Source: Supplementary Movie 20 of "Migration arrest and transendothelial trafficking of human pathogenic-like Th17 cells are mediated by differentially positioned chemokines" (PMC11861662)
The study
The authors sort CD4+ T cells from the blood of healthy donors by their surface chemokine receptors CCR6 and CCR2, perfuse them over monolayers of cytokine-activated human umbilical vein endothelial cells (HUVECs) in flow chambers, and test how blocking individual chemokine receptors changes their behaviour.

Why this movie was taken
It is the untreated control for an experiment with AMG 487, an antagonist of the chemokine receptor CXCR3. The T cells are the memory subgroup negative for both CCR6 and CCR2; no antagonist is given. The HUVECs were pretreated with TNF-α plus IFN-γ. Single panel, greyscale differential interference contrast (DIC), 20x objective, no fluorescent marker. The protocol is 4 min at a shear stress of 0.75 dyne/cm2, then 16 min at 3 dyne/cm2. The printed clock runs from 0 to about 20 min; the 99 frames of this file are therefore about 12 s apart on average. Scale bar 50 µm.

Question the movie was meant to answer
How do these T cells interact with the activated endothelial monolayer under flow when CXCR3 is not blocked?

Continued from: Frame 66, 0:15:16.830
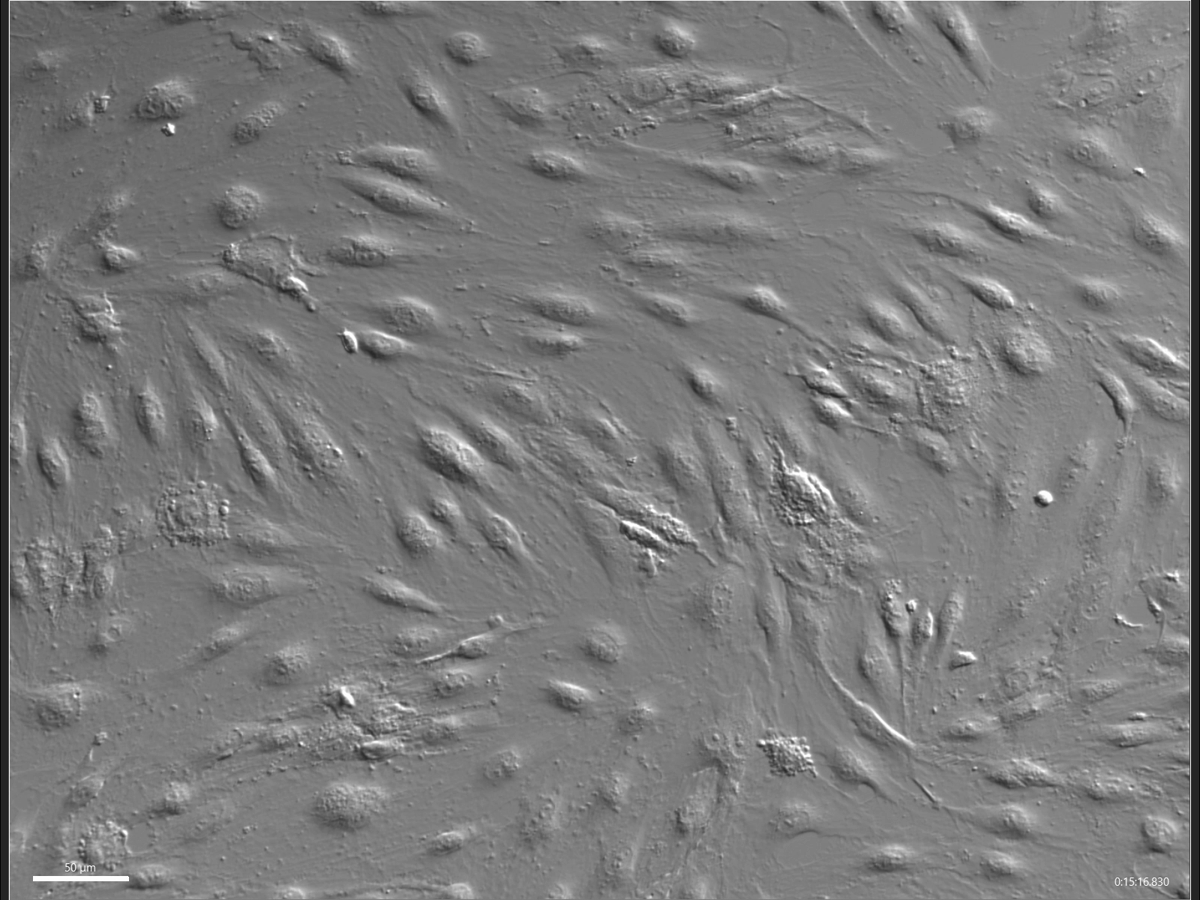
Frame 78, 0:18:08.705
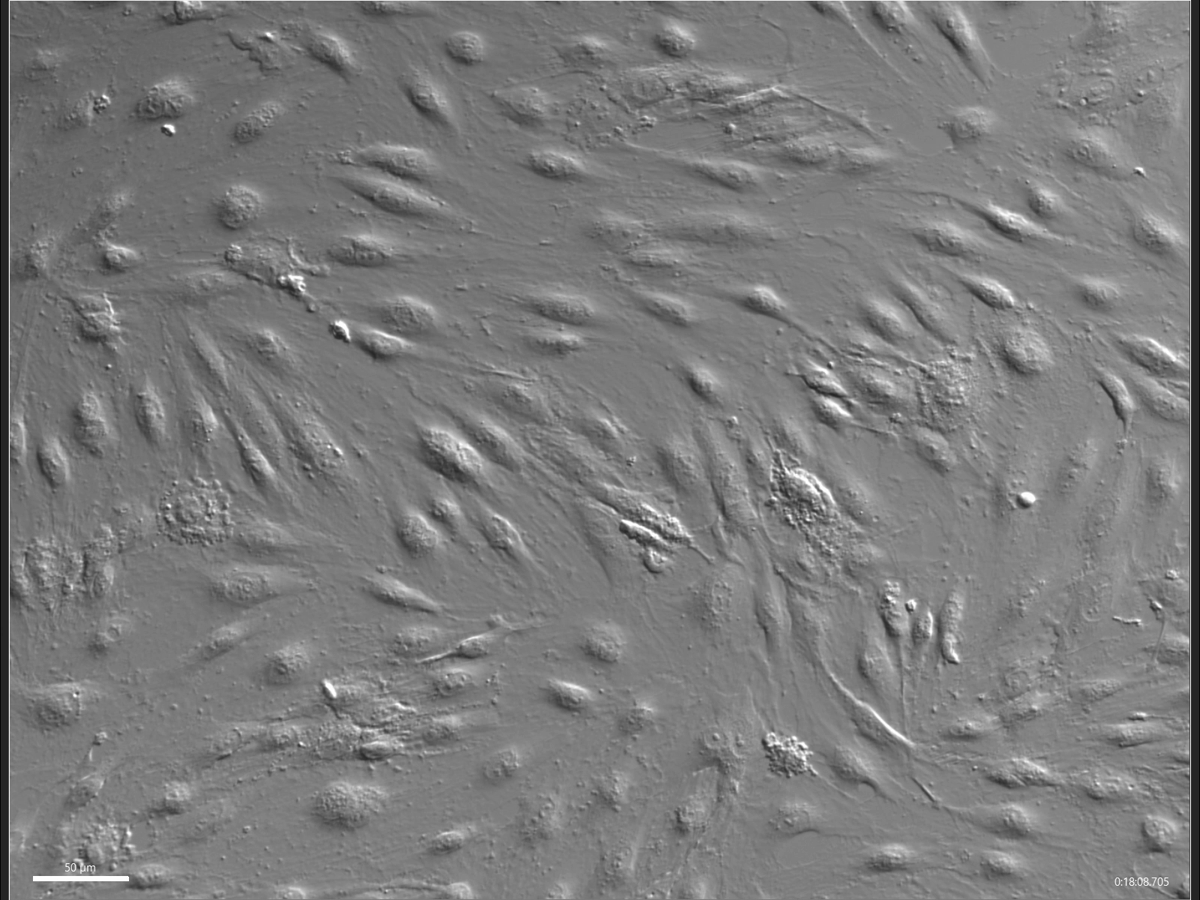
The T cells that remain are nearly all firmly held, and the newest one has almost stopped: the round cell now averages roughly 3 µm/min, advancing only about 10 µm. It probably rolled until enough integrin bonds formed, though it has not yet flattened or polarized.

The older T cells keep crawling. The lower-right one moved up against an upright spindle-shaped HUVEC and now forms a long body along its edge. It could be following the border between endothelial cells or starting to go under; DIC cannot show which. The lower cell of the lower-left pair drew into a narrow, bright rod and shifted about 10 µm. The cell at the elongated HUVEC's tip, long stationary, became lobed and shifted about 7 µm.

The upper cell of the lower-left pair is still without a bright profile, about nine minutes after losing it. What can be followed of it is a granular patch that has moved up against the next elongated HUVEC, so diapedesis remains the likeliest reading. On the ragged HUVEC, the probable T-cell lobe broadened and rounded but stayed low. No T cell visibly detached, and passage below, though likely for one or two cells, remains unproven.

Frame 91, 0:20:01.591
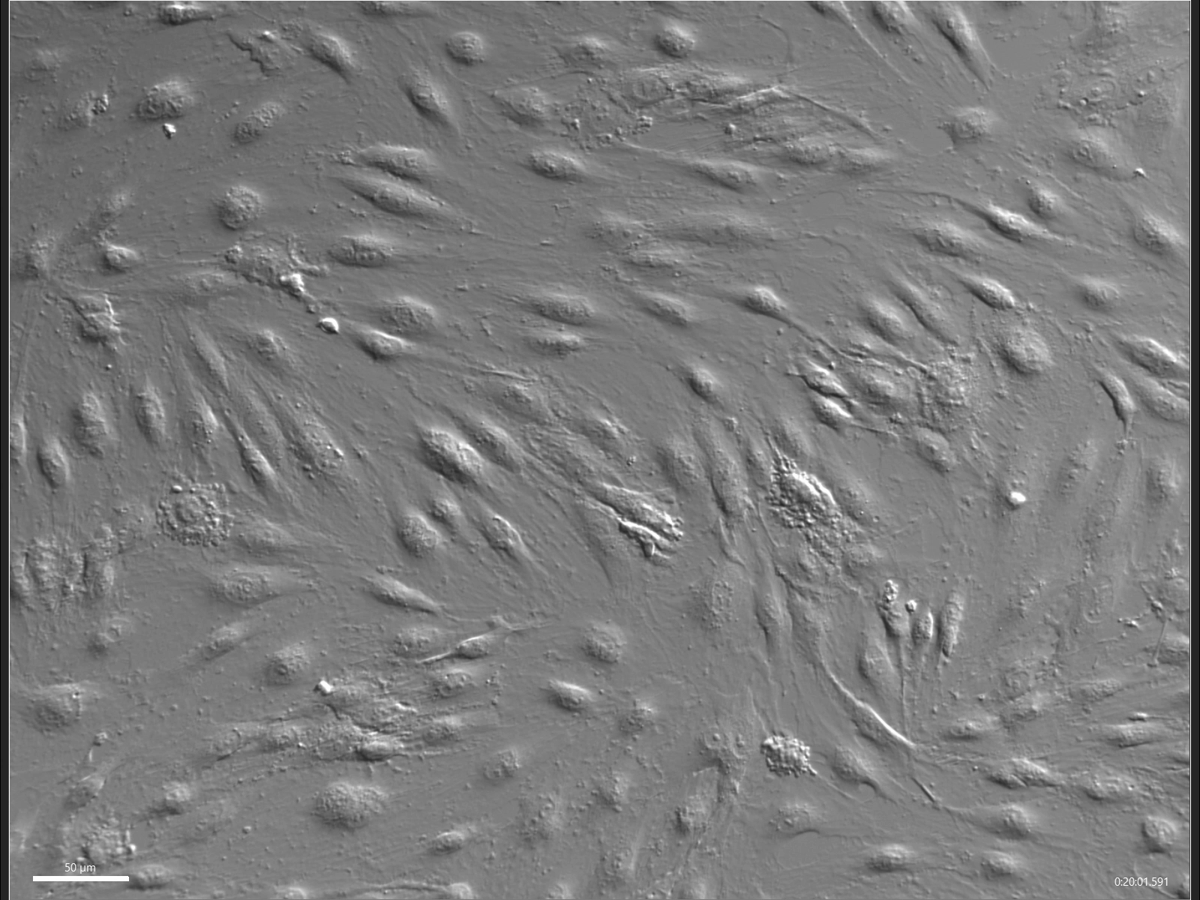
The T cells end the run still bound to the endothelium, and the newest has moved from arrest to early polarization. It lost its round outline and became irregular while advancing only about 5 µm, which supports integrin arrest leading to actin remodelling.

The lower-right T cell is again a candidate for diapedesis. Its bright end beside the upright HUVEC dimmed stepwise, leaving a low contour along that cell's edge. It may have slid under the HUVEC, but this same T cell flattened and re-emerged earlier, so the loss of relief is weak evidence and the movie ends before it can be tested. The upper cell of the lower-left pair is stronger evidence: its bright body has not returned in about eleven minutes, and only a faint patch beside the elongated HUVEC can be followed.

The cell at the elongated HUVEC's tip crawled another 6-7 µm and became compact, while the lower lower-left cell shortened from a rod. On the ragged HUVEC, the probable T-cell lobe became narrow and angular. Of six T cells, three therefore remain bright on the luminal side under high shear, and three lie low or hidden, at or beneath the endothelium. Whether CXCR3 drives this needs the AMG 487 comparison.

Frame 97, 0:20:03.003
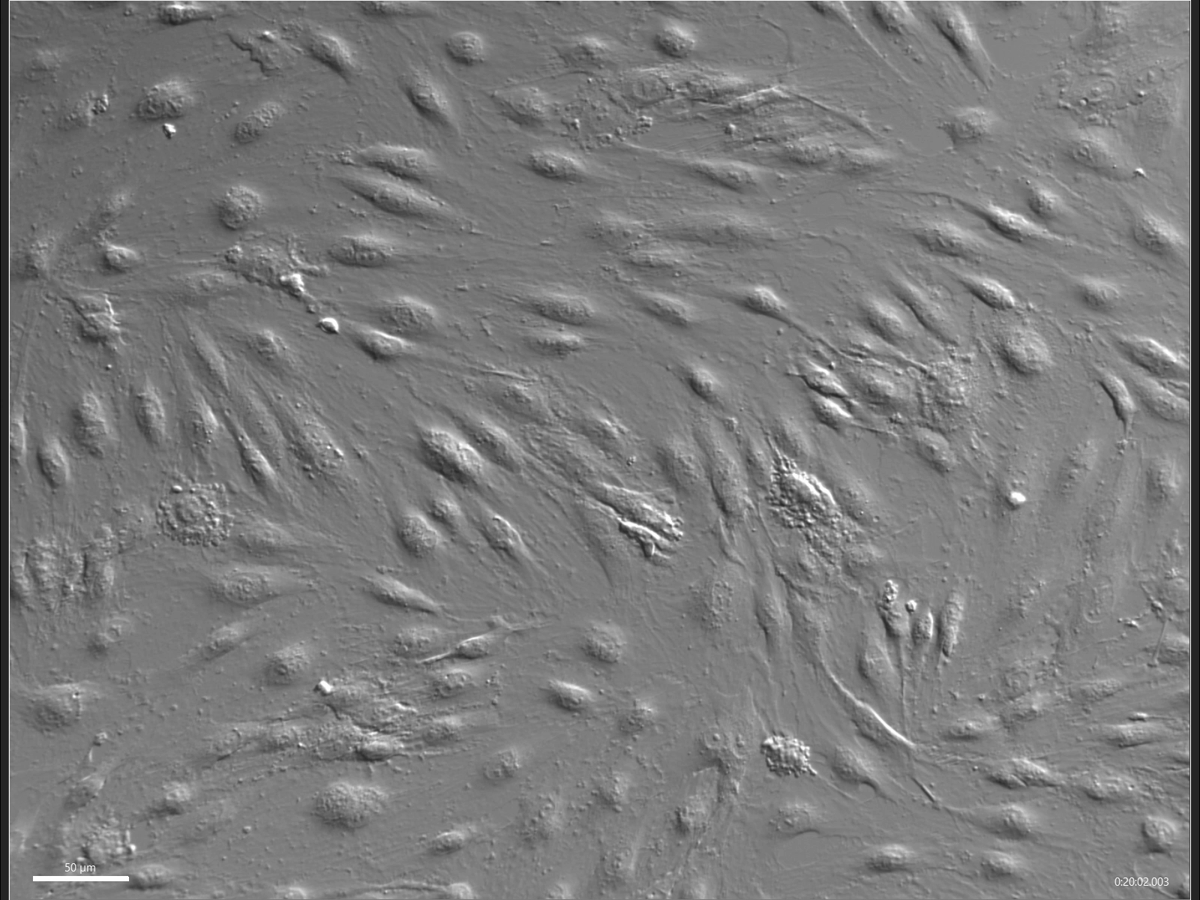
The T cells and endothelium show nothing new, because the printed clock, now at 20:02, has advanced only about 0.4 s and the final frames repeat the same image. They therefore cannot test whether any T cell is crawling, arrested or rolling. The bound cells keep the places and shapes they had at 20:01, and the lower-right T cell's possible second diapedesis stays unresolved.

Across the run, most visiting T cells were lost within seconds, and the rise in shear removed several that had held for longer. The few that stayed remodelled and crawled under the higher shear, and a late arrival rolled, stopped and began to polarize. One T cell flattened and did not regain its bright profile for about eleven minutes, and another was lost under the edge of a HUVEC, so diapedesis is likely for at least one cell but is not proven without a depth marker. With CXCR3 unblocked, these CCR6/CCR2-negative cells can therefore reach integrin-type adhesion and probably cross. Whether CXCR3 signalling is needed for arrest or for later steps remains for the AMG 487 comparison.

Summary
TNF-α and IFN-γ are known to give HUVECs adhesion molecules and CXCR3 ligands, which can turn brief T-cell contacts into integrin-mediated arrest. The HUVEC sheet began essentially without T cells. During low shear, round T cells touched it, about a dozen together near 1:53, but most were gone within about 15 s. When shear was due to rise fourfold at 4:00, about twenty T cells in view fell to seven within one sample; four that had held for 30 s to over two minutes were lost and five stayed. The five then progressed at different rates. The T cell on the ragged HUVEC flattened by 6:47 and was lost under that cell's edge by about 10:47; a low lobe emerged there later. The upper cell of the lower-left pair became a low patch at about 9:08 and never regained its bright profile, while its lower neighbour crawled off as a bright rod. The lower-right T cell lost relief at 7:15-8:11, re-emerged by about 11:00, then crawled along an upright HUVEC and dimmed again by 20:01. The one at the elongated HUVEC's tip stayed round until about 10:00, then polarized and crawled. New capture became rare after about 7:30. One late T cell probably rolled about 70 µm from 12:25 to 15:16, slowed almost to a stop and became irregular. The bound T cells probably combined integrin anchorage with actin-driven crawling.

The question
The movie answers the question partly. With CXCR3 unblocked, CCR6/CCR2-negative memory CD4+ T cells contact the activated endothelium; most leave quickly, but a few arrest, change shape and crawl under the higher shear. Frames at 2:35 and 4:41 show arrest, and those from 6:47 to 20:01 show durable adhesion and remodelling. Diapedesis is likely for at least one cell but not proven: the upper lower-left cell stayed without a bright profile from about 9:08 to the end, and the ragged-HUVEC cell vanished at an endothelial edge. The lower-right cell, low at 9:36, re-emerged, and its second dimming could not be followed. The movie cannot show that CXCR3 drives any step; that needs the AMG 487 comparison, with many cells counted.

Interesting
1. Three early-arrested T cells moved about 15-50 µm in roughly the direction of the rolling cells, while the one on the ragged HUVEC moved the opposite way before it was lost from view. All tracked rolling cells shared one heading, which marks downstream, so most crawled with the flow. In other work, CD4+ T cells crawl upstream on ICAM-1 and downstream on VCAM-1 alone, and blocking LFA-1 on HUVECs made them crawl downstream and cross more slowly [PMC6527389]. Confidence: high for direction, low for mechanism. Test by blocking each integrin.

2. Two T cells flattened in similar ways, but only one reversed. The lower-right cell regained relief within about three minutes, so it may have probed below and withdrawn, or only spread on top. The upper lower-left cell stayed low for about eleven minutes and its patch kept moving, as expected for crawling beneath the endothelium [PMC5810271]. Confidence: high for the difference, moderate for crossing by the second cell. Test with labelled T cells, VE-cadherin and confocal stacks.

3. A HUVEC with no arrested T cell on it was smooth at 1:11, heavily blebbed by 4:41, flatter at 9:36 and beaded again from about 12:30 onward. One T cell rolled across it near 5:23, after blebbing had begun. This could be cytokine-induced death or recoverable cortical contraction. Confidence: high for the change, low for the cause. Test with annexin V, a caspase reporter and HUVECs without cytokine or T cells.

